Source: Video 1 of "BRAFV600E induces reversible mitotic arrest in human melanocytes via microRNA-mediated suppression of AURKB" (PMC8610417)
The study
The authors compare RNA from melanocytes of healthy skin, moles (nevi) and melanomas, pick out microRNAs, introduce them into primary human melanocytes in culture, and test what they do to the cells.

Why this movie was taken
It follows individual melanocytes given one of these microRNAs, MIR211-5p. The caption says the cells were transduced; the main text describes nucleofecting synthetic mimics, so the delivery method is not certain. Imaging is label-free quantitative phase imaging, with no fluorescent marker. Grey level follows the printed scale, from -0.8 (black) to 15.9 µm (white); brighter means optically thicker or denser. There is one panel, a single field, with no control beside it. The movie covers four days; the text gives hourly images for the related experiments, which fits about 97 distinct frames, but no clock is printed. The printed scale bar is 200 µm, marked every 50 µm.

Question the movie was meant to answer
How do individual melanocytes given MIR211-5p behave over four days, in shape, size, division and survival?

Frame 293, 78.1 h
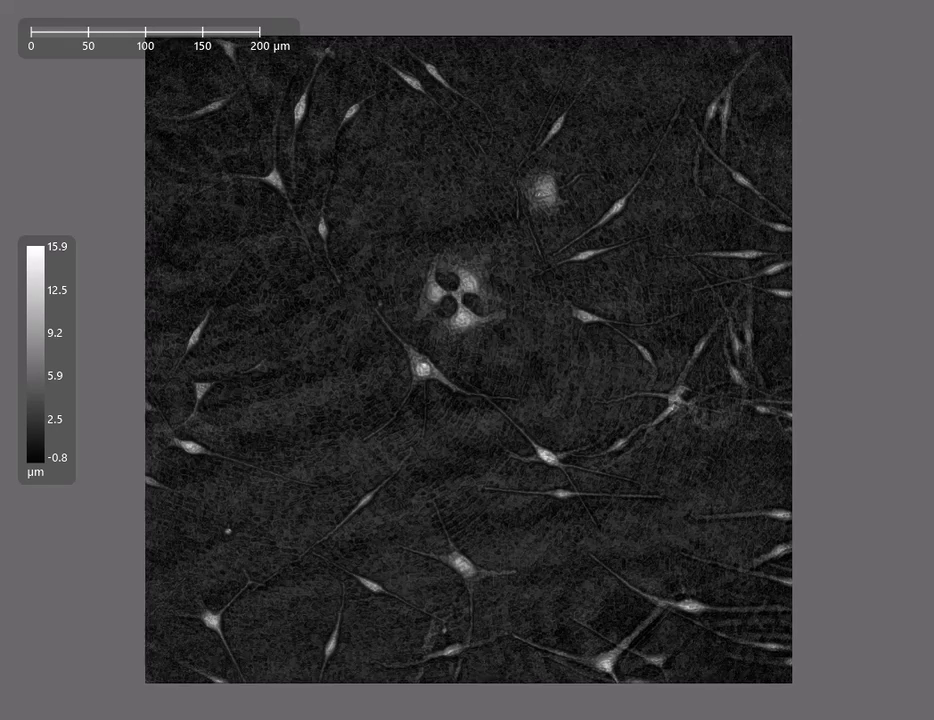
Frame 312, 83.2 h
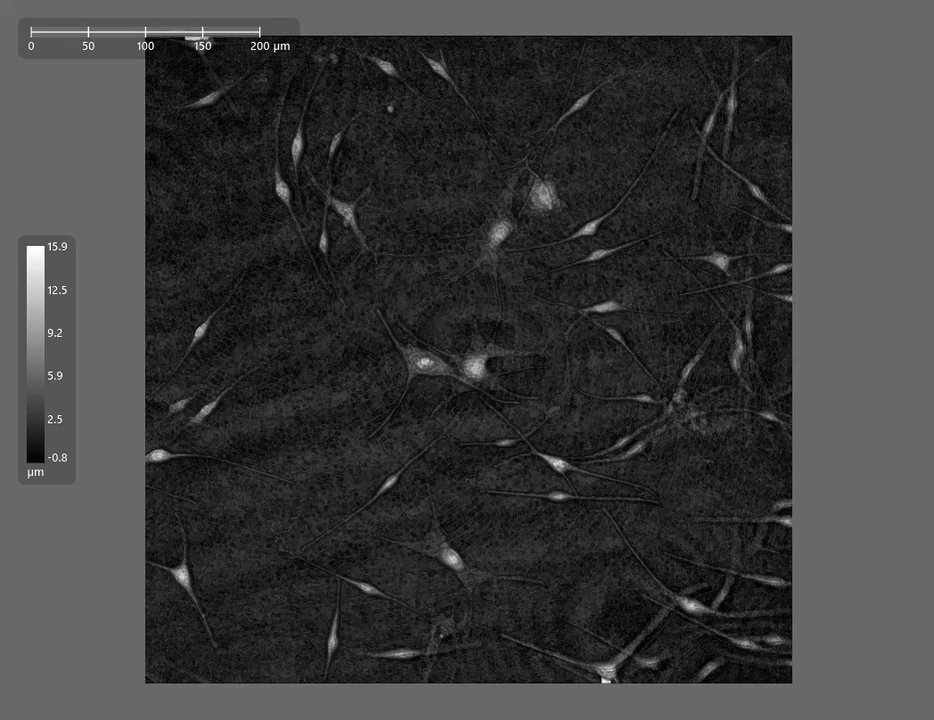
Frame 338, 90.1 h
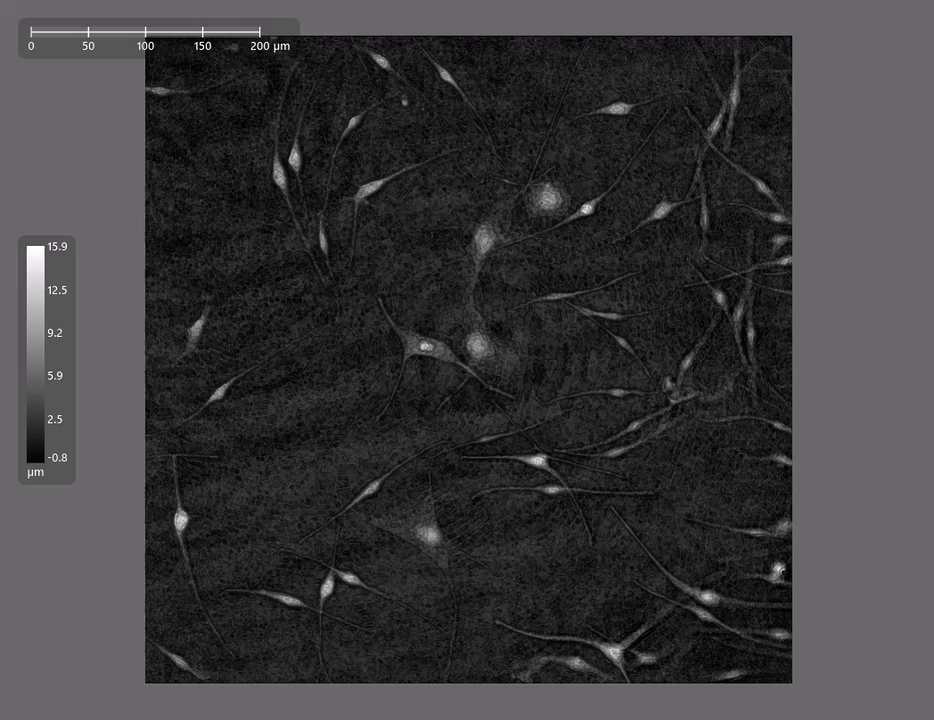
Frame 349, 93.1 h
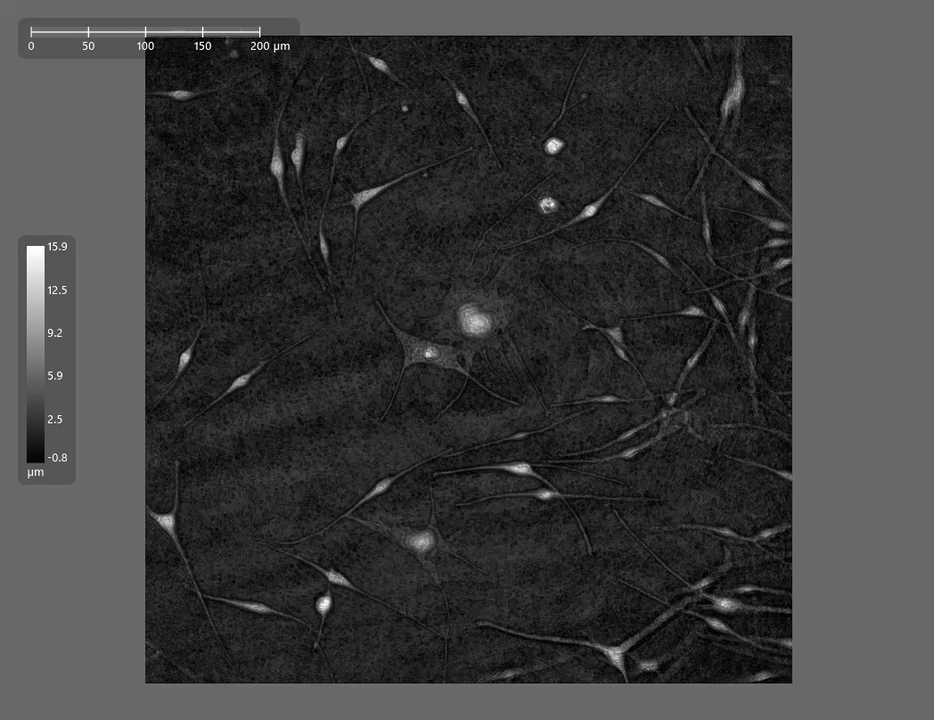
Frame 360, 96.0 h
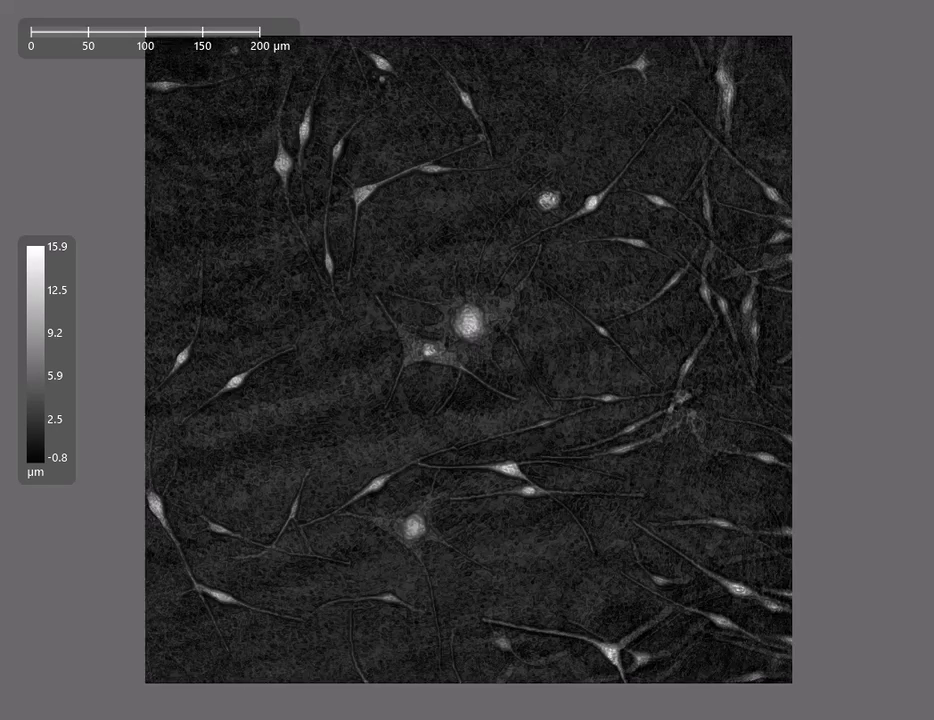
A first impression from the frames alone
Two tripolar daughters rejoin about 14 h after cleavage, apparently along a persistent connecting process. Frames: three separate bodies form by about 79.7 h. The right and lower ones stay linked by a fine process from about 85 h. At 90.1 h the right body is drawn out toward the lower one, and from 92.0 h one thick body occupies the site, still single and rounder at 96.0 h. The notes put its integrated optical thickness near the sum of the two. Established: cytokinesis failing at abscission can regress through an intercellular bridge and give a multinucleate cell. Inference: abscission failed here after long apparent separation, and the bridge guided late refusion. Repression of an abscission regulator such as Aurora B by MIR211-5p would fit, but one event without a control cannot show it. One cell lying on another is the main alternative.

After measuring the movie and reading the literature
Two daughters of a three-way division rejoin
In one filmed event, two of the three products of a giant pigment cell's division drew together about 13 to 14 hours later into what looks like one large cell, which the source paper already shows in a figure supplement and which other cell types are known to do.

The tests that would settle fusion, membrane continuity and a count of nuclei, cannot be made on this label-free movie, and there is one event and no control.

What is seen: a very large melanocyte rounded up at 77 h, cleaved into three at 78 h, and by 79 h its three products were separate. One walked off to the upper left. The other two stayed apart for about 12 h. At 90.1 h the upper one was drawn out toward the lower; an hour later they formed a thick dumbbell, and from 92.0 h there was one body, still single four hours later when the movie ends. The first reader's observation is correct.

Fusion or overlap? Optical thickness averages 6398 units before and 6065 after, but the first single image is 9-20% low and the earlier sums vary by as much. That rules out loss of one partner and would also hold for a stacked pair. Against fusion, the body is still kidney-shaped at 93 h and its core area is 14-27% below that of the pair at 90-91 h. For it, a broad neck forms first, the outline rounds up and one veil with radiating processes appears, like the mother's. I put true merger at about 75%.

The persistent connecting process is not shown. A ridge between the bodies is above background in 6 of 12 images, but the test also misses processes plain to the eye. A retained bridge and a new contact after abscission both remain open.

The source paper already reports this event. Figure 1-figure supplement 1 follows this very cell and marks a bridge joining two daughters 'that then remerge'; the text ties it to cytokinesis failure, said to be absent from controls. Two details deserve care. The 'anaphase bridge' is a neck that formed about 12 h after anaphase. And the third yellow arrowhead in the lower panels appears to rest on a neighbouring giant cell that was in place before the division. Neither affects the remerging pair.

Nor is the behaviour new. In chrysotile-treated human cells, regression comes 4-16 h into cytokinesis, some daughters fuse after their bridge seems resolved, and three-way divisions can end with two products fusing. Multi-daughter HeLa divisions under confinement also re-fuse.

A role for MIR211-5p or Aurora B in this cell is untested. Of three ordinary sister pairs watched here, none obviously rejoined, too few to compare. What is left as new is a measured delay for one event and a query about one arrowhead.

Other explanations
1) Two intact cells stacked or pressed together, about 20%. For: conserved thickness is expected, the kidney shape at 349, the smaller core area than at 338-342, and hourly phase images cannot see two membranes. Against: the thick neck that forms first, and one round outline and one veil to the end.
2) Regression along a bridge that never abscised (a subtype of the best explanation), about 40%. For: a link detected at 297-308, 319 and 338. Against: not detected in 6 of 12 images, with a test of limited sensitivity.
3) Abscission, then dendrite contact and fusion of sisters (other subtype), about 35%. For: the gap in the link and the new thick protrusion at 338. Against: no clean break was imaged. PMC4891019 describes this alternative.
4) Repeated frame, drift or threshold artefact, under 2%. Images differ at each step and the neighbouring branched cell stays in place.
5) A third cell supplying the mass, under 3%. The third daughter moved to the upper left; the bystander giant cell stayed at about (544,197). Noted against: the bystander shrank from about 2950 to 1710 units (global background) in the same hour the bodies joined, 342 to 345, but stayed separate and in place.

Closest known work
PMC8610417 (source, opened): the same event, described as remerging.
Nearest other: PMC4891019 (opened): RPE-1 and LC-HK2 cells with chrysotile. About 20% of mitotic cells regress to one multinucleate cell after 4-16 h in cytokinesis; in some the bridge seemed resolved but daughters approached or put out new protrusions and fused; multinucleate cells divide into 2-4 daughters often followed by fusion, including three-way divisions where fusion leaves two. Same: tripolar division, rejoining, delay range. Differs: cell type and cause. Left as new: only the measured delay in one melocyte event (human melanocyte) and the arrowhead query.
PMC3382600 (opened): HeLa under confinement; three- and four-daughter divisions sometimes 're-fuse' before the next cycle.
PMC5355243 (opened): long cytoplasmic-bridge stage before regression (MeT5A 354 +/- 376 min) with asbestos, including incomplete multipolar mitoses.
PMC6702736 (opened): septin-held bridges regress late in detached fibroblasts.
PMC6721694 (opened): heat-induced cytokinesis failure, fusion and multipolar division.

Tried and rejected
Global threshold segmentation fused the lower daughter with the branched neighbour, so its totals near 6000-7100 at 308-338 were discarded for seeded discs with local background. The first ridge script failed on an argument; the second ran to 338 and then stopped. The ridge test was rejected as proof of either a persistent or a broken link because visible processes often score near background. Ordinary divisions as an internal comparison, by eye: 0 of 3 sister pairs obviously rejoined; the pair born at 147 stayed two cells to at least 199 (about 14 h), and two pairs born at 244-252 were watched to 293 (11-13 h); too few for a rate, and cells crossed, so identities in the last two are less sure. Not run: a count of thickness peaks inside the single body. No other paper reporting MIR211 or AURKB with this event was found.

